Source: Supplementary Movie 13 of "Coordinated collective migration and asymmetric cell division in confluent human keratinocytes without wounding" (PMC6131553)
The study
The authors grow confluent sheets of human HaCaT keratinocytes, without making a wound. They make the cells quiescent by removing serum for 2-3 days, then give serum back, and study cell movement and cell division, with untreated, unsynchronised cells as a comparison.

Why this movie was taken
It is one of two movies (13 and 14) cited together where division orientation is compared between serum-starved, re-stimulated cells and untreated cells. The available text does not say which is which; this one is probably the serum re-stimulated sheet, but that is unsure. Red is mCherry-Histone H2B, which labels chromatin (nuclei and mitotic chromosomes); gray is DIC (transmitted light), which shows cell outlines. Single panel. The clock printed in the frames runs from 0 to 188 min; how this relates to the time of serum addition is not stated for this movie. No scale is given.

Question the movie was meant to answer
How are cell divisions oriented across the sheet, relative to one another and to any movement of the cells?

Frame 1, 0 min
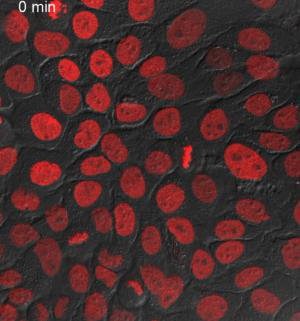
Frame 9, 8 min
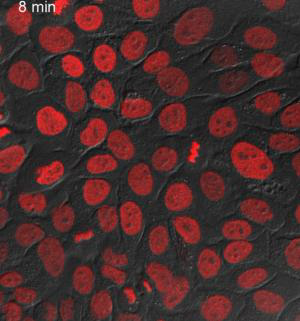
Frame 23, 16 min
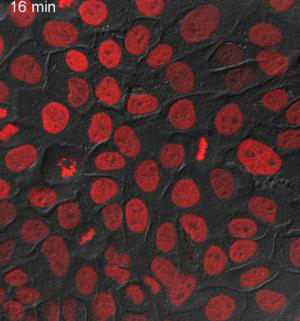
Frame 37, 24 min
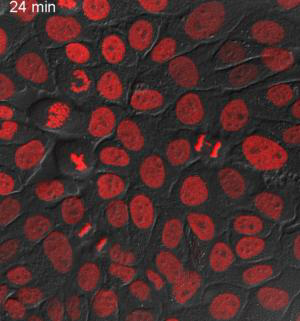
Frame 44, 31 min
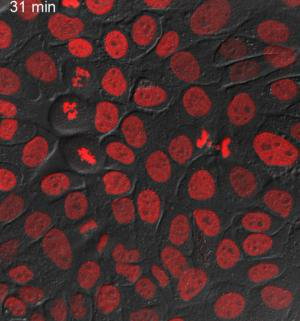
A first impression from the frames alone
Polarity at mitotic entry opposes sheet travel, but the final division axis often does not follow it. Seen: nuclei notch and then break into crescents that mostly open away from the direction of travel, and the authors' arrows agree. Many plates then swing before anaphase, so only about half of the readable axes keep near the arrow line. Known: separating centrosomes can dent the nucleus before envelope breakdown. Inference: migration polarity is inherited up to envelope breakdown and then overwritten in metaphase by another cue, such as shape, tension or crowding. The movie may therefore show two orientation steps: a tight early one and a loose late one.

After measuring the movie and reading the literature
Cells enter division rear-facing; final axes scatter
In one moving sheet of human skin cells, 15 of 16 marked nuclei opened toward the rear as they began to divide, but only 6 of the 13 that could be followed then split close to that line, and scatter was also seen in a sheet without shared movement.

A cell sheet that travels together could pass its front-rear polarity on to its divisions. The first reader saw tight polarity at mitotic entry and loose axes at anaphase. Both are in the pixels; only pairing them cell by cell goes beyond the paper. The cause of the scatter is untested: no centrosomes, cell shape or tension could be measured for these cells.

Entry. Without freeze frames and one jump of about 12 pixels, I followed all 16 arrowed cells. They had been moving up and right. Fifteen of 16 arrows point away from the cell's own earlier movement, and a notch measure blind to arrow angle and drift agrees in 14 of 16, though it fails in one cell and is loose in four. All cells share one heading, so a tie between each notch and its own path is not shown. The paper reports this result and lays out this movie's cells in Supplementary Fig. 5a. Untreated Movie 14 lacks the common direction (R 0.29 against 0.86).

Final axis. Thirteen cells could be scored, not blind. Six divided within 30 degrees of their arrow and six more than 60 degrees away; median 42 degrees. No alignment is detected, though 13 cells cannot exclude a weak one. The fall in common order from arrows to anaphase is not significant (p=0.14). Plates swing by 6 to 79 degrees, toward and away from the arrow, and are already scattered at 8-14 minutes. So a tight axis held and then overwritten in metaphase is not shown.

Control. Movie 14 also scatters (median 39 degrees, n=9; p=0.59). Scatter therefore does not require shared migration. But very large deviations are 1 of 9 there and 6 of 13 here, so an added effect of migration or serum is not excluded. One cell in Movie 17 turned by about 50 degrees, by eye.

Explanation. The notch most likely marks where the poles sit, and the spindle axis is set later by local cues, as known in other cells. I put this at about 65%. A related possibility is that the arrow never was a spindle axis, since both poles lie in the notch. The gap in Movie 13 deviations (1 of 13 between 20 and 60 degrees) hints at it, but was noticed afterwards and is missing in Movie 14.

Standing. The paper has the entry half. It plots the late spread in Fig. 4a, with some excess parallel to migration, and one swing in Fig. 4b. Left as new is a modest pairing: a prophase arrow did not reliably give the same cell's final axis. Blind scoring with a centrosome marker over many fields would settle it.

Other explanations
(a) The arrow was never a spindle axis: it marks the side with both poles, and the spindle can form along or across it depending on how they separate. FOR: poles in the concave side; 1/13 deviations between 20 and 60 deg (post hoc p=0.005); plates already spread at 8-14 min. AGAINST: Movie 14 has 4/9 in that range. About 40%; compatible with the best explanation. Needs a centrosome marker; could not be run.
(b) The final axis follows sheet travel. FOR: A0 and A2 (32 and 38 deg). AGAINST: over 13 cells mean deviation from flow 36-44 deg, p=0.10-0.43. About 15%.
(c) Projection and scoring error: out-of-focus or tilted divisions (A1, A5, A6) and unblinded scoring. AGAINST: A2, A9, A10, A12 show both sisters sharply and still deviate by 62-82 deg. About 15%.
(d) Stage drift makes the travel direction. AGAINST: Supplementary Fig. 5a marks migration rightward and slightly up for this movie. About 5%.
(e) Arrow choice by the authors. AGAINST: 14/16 by the drift-blind notch, but in arrowed cells only; Supplementary Fig. 5a marks a few cells with an asterisk in place of an arrow. Not excluded for unmarked cells.

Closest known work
Nearest opened: PMC6131553 (the source): same movie; prophase polarity opposite to migration and, separately, broad final axes. Left as new: only the per-cell pairing, 13 cells here and 9 in Movie 14.
PMC10791920 (opened, passages): in RPE-1, prophase centrosome placement follows a nuclear cue, independent of the cortical cues that orient the spindle later. Same: two steps. Differs: no migrating sheet; shortest nuclear axis rather than front-rear.
PMC12193269 (opened, passages): final axis follows prometaphase geometry and force rather than memory of interphase. Same: earlier orientation is overridden. Differs: no prophase notch or collective migration in the passages read.
PMC11165716 (abstract only): stress reorients divisions in metaphase in the Drosophila embryo.
PMC6959978 (abstract only): division axis corrected in telophase in mouse epidermis.

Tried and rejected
Coupling of notch to the cell's own track: not detectable (p=0.10 and 0.37). Final axis follows flow: not significant (p=0.10-0.43). Loss of axial order from arrow to anaphase: not significant (p=0.14). Steady loosening through metaphase: medians nearly flat, though cells over 60 deg go from 3/13 to 6/16 and 4/11. More scatter in the moving than the untreated sheet: p=0.59 on all deviations, yet 6/13 against 1/9 over 60 deg, too few to settle. Pooled 22 cells: mean deviation 38 deg, p=0.11 against random. First crops were centred on arrow tails and missed the cells; re-centred on arrow midpoints. Cells entering without arrows were not measured.

